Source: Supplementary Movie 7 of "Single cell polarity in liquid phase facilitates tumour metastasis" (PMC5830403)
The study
The authors ask whether single tumour cells that are detached from any surface have an organised, polarised distribution of membrane and cytoskeletal proteins, how any such organisation arises, and whether it matters for metastasis. They use cell lines, patient samples and mice.

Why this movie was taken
It is one of several live recordings of cells being detached from their dish. The cell is a human SkMel2 melanoma cell stably expressing ezrin-GFP. Ezrin is a protein that links the plasma membrane to actin; brighter grey means more ezrin-GFP signal. Cells were grown on a chamber slide, Versene/EDTA (a detaching solution) was added at the microscope, and acquisition started immediately. Single-panel widefield fluorescence, 20x objective, one image every 30 s; the printed clock is mm:ss and runs from 00:00 to 49:30. Scale bar 10 µm. No untreated control cell is shown in this movie.

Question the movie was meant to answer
How do the shape of the cell and the distribution of ezrin change, if at all, during detachment, and where in the cell is ezrin found over time?

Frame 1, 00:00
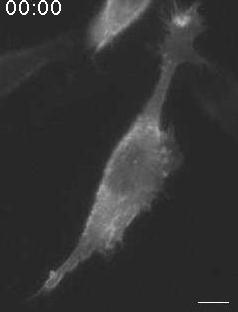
This melanoma cell is still spread and anchored, held in a stretched shape by adhesion to the dish. In adherent cells generally, integrins need calcium or magnesium to grip the matrix, and they resist the pull of the actomyosin cortex. Ezrin, once opened by PIP2 binding and phosphorylation, ties the plasma membrane to that cortex and concentrates in microvilli, ruffles and filopodia, while inactive ezrin stays in the cytoplasm. EDTA chelates those ions, so the experiment removes the anchorage and asks whether the cortex and its ezrin become evenly distributed or organise to one side.

The cell spans roughly 100 µm, with a thin tail at one end and, at the other, a long process ending in a spread, spiky foot. No image from before the chelator is shown, so this is not a clean untreated state: the tail already ends in a small ezrin-lined loop with a thread trailing beyond it, which could mean that this end has begun to let go. Ezrin-GFP has no single dominant pole: it lines the cell margins, marks fine spikes and ruffles along one flank of the body, and is brightest in a small patch in the foot. These spots probably mark actin-rich membrane folds, although widefield light also brightens thicker regions. The dimmer oval in the body is probably the nucleus, from which ezrin is largely excluded. The ezrin pattern is therefore already uneven, but scattered over several sites.

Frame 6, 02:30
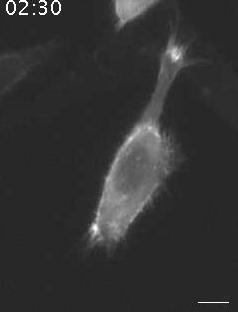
The melanoma cell is losing its grip at both ends, and its contractile cortex is probably pulling the freed ends inward. The tail goes first, drawing in by about 20 µm in two minutes and then almost stopping as it reaches the body. The foot at the other end holds until roughly 01:30, then folds up and moves about 10 µm toward the body. Thin threads trail from both ends, probably retraction fibres still stuck to the dish, so the cell is only partly released. A neighbouring cell also pulls back, as expected if chelation weakens adhesion generally.

Ezrin-GFP brightens sharply at both retracting tips, and a rim sharpens where the long process joins the body. Piled-up membrane and cortex could explain the bright tips without new ezrin recruitment; widefield signal cannot separate the two. The body has hardly rounded, and with bright sites at opposite ends, ezrin has not yet settled on one pole.

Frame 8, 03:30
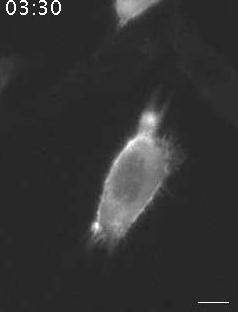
The foot has let go, and the cell is now reeling in its long process. Its tip, which had moved only about 10 µm by 02:30, travels over 20 µm toward the body in this one minute, covering about 13 µm in the first half and about 9 µm in the second. Recoil that is fastest at release and then slows fits stored elastic tension running down; myosin contraction could also contribute, and the movie cannot separate them. A sideways thread from the foot is gone by 03:00, and the remaining threads trail behind the tip, so some attachments have probably given way while others still drag.

The process is now a short stub capped by a rounded, ezrin-bright knob. Membrane and cortex gathered from the collapsing process could supply that brightness without new recruitment, and its softer outline may mean it has lifted out of focus. The opposite end barely moves and keeps its bright spot and fibres, while the spiky flank persists. Release is thus uneven around the cell, and ezrin still has no single pole.

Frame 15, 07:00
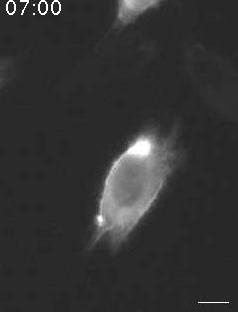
The melanoma cell has finished absorbing its long process, and ezrin now has one dominant site, exactly where that process entered the body. The knob slows as it docks, covering roughly 4 µm in the first 30 s and 3-4 µm in the next minute, then only about 1.5 µm more from 05:00 to 07:00, as expected if the stretched process has run out of slack.

During docking the knob merges with the bright rim at its base to form a cap about 8 µm long and 5 µm thick, beside the nucleus. The cell's total measured ezrin-GFP signal stays within about 2% of its starting value through 05:30, so the cap is most simply explained by ezrin already in the cell being gathered there, probably in compacted membrane and cortex. Transfer from the cytoplasm remains possible, and the saturated cap hides part of its own signal. The cap stays compact for two minutes, whereas freely diffusing ezrin should spread within seconds to tens of seconds, so it is probably held by actin-rich folded membrane.

The smaller opposite spot creeps 2-3 µm along the margin toward the cap. Fibres and the spiky flank persist, and the body remains elongated, so the ezrin asymmetry emerges before rounding.

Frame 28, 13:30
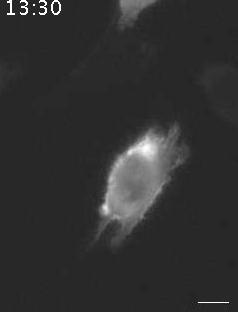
The melanoma cell has moved from fast retraction to slow rounding: its body is still tethered, but the ezrin cap keeps its position. From 07:00 to 12:30 the cap stays beside the nucleus and becomes only slightly more compact. Holding for over five minutes strengthens the case for a stable scaffold, probably actin-rich folded membrane, over a passing pile-up.

The body shortens mainly from the tail end. Its margin draws in by about 3 µm, leaving a notch between two remaining strands, and the small ezrin spot creeps a similar distance toward the cap without merging. Cortical tension working against the last attachments could explain this slow pace, roughly 0.5 µm per minute.

The cap's dimming at 13:30 is probably not ezrin loss: the cell's fibres and a neighbour's sharpen at the same moment, suggesting that focus moved toward the glass. If so, the cap sits above the adhesion plane, while fibres beside and opposite it probably still hold the cell down.

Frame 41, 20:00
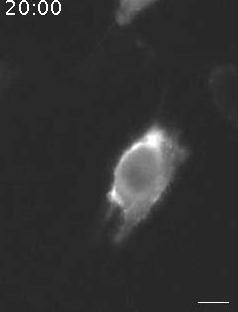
The cell is still rounding slowly, but its body now also shifts toward the capped end while one broad tail strand stays almost fixed. Cap and nucleus each move about 3-4 µm that way and the small opposite spot about 5 µm, deepening the notch between the tail strands; cap and spot come only 1-2 µm closer. The tail strand barely shifts, so this is not simply stage drift. Probably the tail-end grip is yielding while cortical tension, and perhaps a faint fibre now visible beyond the cap, pulls the body. The spiky flank beside the cap withdraws its longest spike.

The ezrin cap moves with the body and keeps its place beside the nucleus, so it belongs to the cell's cortex rather than to a fixed site on the glass. It is bright again, supporting focus as the cause of the earlier dimming. Ezrin also forms a smoother, brighter rim from cap toward spot; this could be recruitment, or a steeper margin seen edge-on. The second spot persists, so polarity is dominant but not exclusive.

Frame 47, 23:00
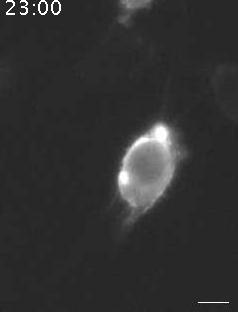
The melanoma cell loses a main tail-side hold, and its body recoils into a smoother oval. The second ezrin spot creeps only 1-1.5 µm until 21:30, jumps 2-2.5 µm by 22:00, then slows step by step. The nucleus and cap lurch about 1 µm or more the same way in that half-minute, so the whole body springs toward the capped end. The thick strand beside the spot thins to faint fibres, the notch rounds out, and the broad tail strand narrows and draws in. This sudden step suggests an attachment gave way and released stored tension, on top of slower cortical contraction.

The spot becomes a compact, bright knob, repeating what happened when the long process collapsed: folded membrane and cortex probably gather where a tether retracts, though recruitment could add to it. It also shifts about 3 µm along the margin relative to the nucleus, narrowing its distance from the cap from about 21 to 18 µm, while the cap hardly moves relative to the nucleus. The cortex on the tail side may therefore be moving or shortening. The cap rounds into a protruding knob, and the spiky flank shrinks. Ezrin thus has two strong foci on one side, making single-pole dominance less clear than at 20:00.

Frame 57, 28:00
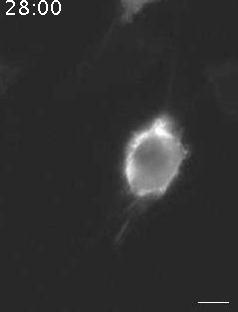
The melanoma cell continues to round as its tail-side hold shrinks to thin fibres. By 25:30 the broad tail strand has thinned and the tail margin has drawn in by about 2 µm, reaching roughly 4 µm by 28:00, while the body shifts slightly toward the capped end. The pace is gradual, so cortical tension working against weakening attachments fits better than another sudden release. Fibres beyond the tail and cap show that the cell is still tethered.

Both ezrin foci stay bright until 25:30, with the second spot creeping about 2 µm and the cap about 1 µm. Their abrupt fading by 26:30 is probably not ezrin loss, because neighbouring cells' edges and fibres sharpen simultaneously, as expected if focus shifted toward the glass. The foci therefore probably sit above this plane, though dispersal of the second spot cannot be excluded. Ezrin remains strongest at the cap base and along the adjoining flank, with a thin rim at the tail margin, so the asymmetry persists in this lower view too.

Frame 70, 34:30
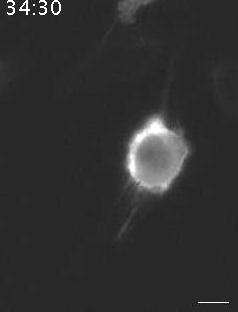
The melanoma cell's ezrin is consolidating into one crescent over the capped side as its body becomes nearly round. The cap brightens again by 30:00-31:00. The adjoining flank then fills in, so by 32:30 a thick, bright band runs unbroken from the cap to where the second focus sat, while the opposite, formerly spiky side stays thin and dim. The gain is largest in the cap and the flank next to it; the far end of the band mainly sharpens, with little change in its total signal. A tail fibre stays as sharp while the crescent forms, so refocusing upward is a poor explanation. Ezrin could be recruited to this cortex, or the two foci and their folded membrane could be drawn together as the cortex shortens; a steeper, thicker margin would also add widefield signal, particularly at the far end.

Rounding is slow: the tail margin draws in by about 2 µm, leaving a body about 19 by 22 µm that is still angular opposite the crescent. Fine fibres still fan from the tail and one extends beyond the cap, so ezrin is strongly one-sided before full release. The second focus noted at 23:00 now looks like part of one polarised domain rather than a competing pole.

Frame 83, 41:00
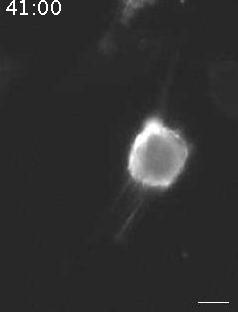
The melanoma cell keeps its ezrin pole at the cap and the flank next to it, while only the far end of the crescent loosens. The cap stays saturated and rounds into a knob, and the cap-side half of the flank band brightens and thickens. The far end, sharp until about 38:00, becomes dimmer by 41:00 and broadens from about 3 to 4 µm. Meanwhile the nucleus moves about 2 µm away from the far flank, mostly after 39:00, and the ezrin-containing zone between nucleus and cell edge widens by about 1 µm. The tethered cell may be tilting so that ezrin-rich cortex is seen more face-on, or cytoplasm and cortex may be rearranging as it rounds; some ezrin may also shift from the far end toward the cap. One focal plane cannot separate these.

The formerly spiky side pulls in its ragged folds and gains a finer, slightly brighter rim, so ezrin is less exclusively one-sided than at 34:30, with the cap its most stable site. The tail margin draws in only 1-2 µm. Fibres still hold at the tail and beyond the cap, so detachment remains incomplete.

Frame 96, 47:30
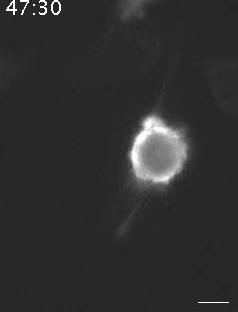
The melanoma cell completes most of its rounding, and ezrin draws back into a tight cortical rim that stays thickest on the capped side. By 44:00 the flank band is bright and mostly saturated again, and by 45:30 it has thinned from roughly 3.5-4 to about 2.5 µm, with the nucleus lying about 1 µm closer to the cell edge. The loosening noted at 41:00 was therefore largely transient, which fits tilting or rearrangement better than lasting ezrin loss, although the extreme far end is dim again at 47:30. Cortical tension probably pulls the corners in: the tail margin retracts by about 1 µm, leaving a nearly circular body about 18-20 µm across. Some of the sharpening may come from focus rising, since the neighbour and the outer end of the tail fibre blur.

The cap stays at its pole but looks different after 45:30, as a lobed knob with a narrower neck and a bright rim closing beneath it. This would fit folded membrane sitting outside the round cortex, but the same rise in focus could simply reveal lobes that were already there. The opposite side keeps a thinner, dimmer rim, so ezrin is enriched at one side, not exclusive to it. Tail fibres fade to mainly one, yet a thread beyond the cap persists, so the cell is still tethered.

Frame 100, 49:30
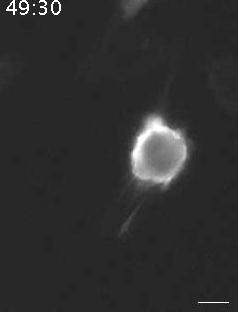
The melanoma cell ends the recording nearly round but still tethered, with ezrin enriched on the side where the long process collapsed. Its outline, about 18-20 µm across, hardly changes, so rounding has almost reached a plateau.

The main change comes after 48:30: the cap softens and its lobes are no longer resolved, while a tail fibre, a neighbour's edge and the rim opposite the flank sharpen together. Focus probably moved toward the glass, supporting a cap that sits above the adhesion plane rather than one losing ezrin, and showing that its lobed look depends partly on focal height. Fine tail strands reappear, so their fading at 47:30 was at least partly focal. The ezrin-containing gap between flank and nucleus widens again by almost 1 µm and the far flank band broadens, so the apparent thickness of this side depends on focal height. That does not settle the loosening at 41:00, because the tail fibre showed no such sharpening then.

In this cell, ezrin asymmetry arose early, during retraction, and persisted through rounding, although a thinner rim surrounds the whole cortex. Without a membrane marker, recruitment and folded membrane remain inseparable; whether the pole survives full release is not shown.

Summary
An adherent cell stays stretched because its adhesions resist cortical tension. EDTA weakens those adhesions, and this melanoma cell rounds in two phases. At 00:00 it spans about 100 µm, with ezrin scattered along margins, spikes and the foot of its long process. By 03:30 the tail and most of the process have retracted rapidly, and ezrin-GFP brightens at both retracting tips. The larger tip docks beside the nucleus by about 05:00 as a cap, while the cell's total measured signal hardly changes; a smaller spot remains toward the tail. Over the next 40 minutes the body rounds slowly, probably as cortical tension works against remaining tethers, with a sudden recoil near 21:30-22:00. In HeLa cells, slow EDTA detachment likewise needs ROCK-driven contractility (PMC10165398), which this movie does not test. The second focus moves closer to the cap, then is no longer distinct within a continuous ezrin crescent by 32:30-34:30. By 49:30 the cell is nearly circular, about 18-20 µm across and still tethered, with the cap and adjoining flank brighter than the rest of a complete cortical rim.

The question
The movie answers partly. For this cell, the shape change is clear: stretched at 00:00, compact but elongated at 07:00, nearly round but angular at 34:30, rounder at 49:30. Ezrin changes from scattered sites to a dominant cap at 07:00, two foci at 23:00, a one-sided crescent at 34:30, and a rim with a persistent cap at 49:30. Asymmetry therefore appears during retraction, before rounding, and is enriched rather than exclusive. The movie cannot show whether ezrin is recruited or merely concentrated with folded membrane. Saturation and focus shifts near 13:30, 26:00 and 49:00 limit intensity comparisons. One still-tethered cell without an untreated control cannot establish generality, cause or polarity in suspension.

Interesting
First, the dominant ezrin site forms where the longest process collapses, and a smaller one where the tail collapses. Adherent shape may therefore bias the later pole. The location is clear here; the rule is tentative, because two companion detachment recordings differ: in one (Supplementary Movie 8) the ezrin-rich side already exists before the cell retracts, and in the other (Supplementary Movie 5) a spot sharpens beside trailing fibres only once the body is nearly round. Growing cells on micropatterns that dictate process position, then detaching them, would test it.

Second, the second focus moves about 3 µm along the margin relative to the nucleus around 22:00, and a crescent later spans its position. Cortical flow or shortening could merge ezrin domains, but tilt could contribute. My confidence is moderate for movement and low for merging. Confocal stacks with actin and membrane markers, with and without myosin inhibition, would help.

Third, the cap persists for over 40 minutes, suggesting a stable store of folded membrane outside the round cortex. Persistence is well supported; the structure is a guess, since the lobed, necked form seen around 47:30 is lost when focus shifts toward the glass by 49:30. Ratio imaging against a membrane dye, FRAP and electron microscopy could distinguish folds from ezrin enrichment.

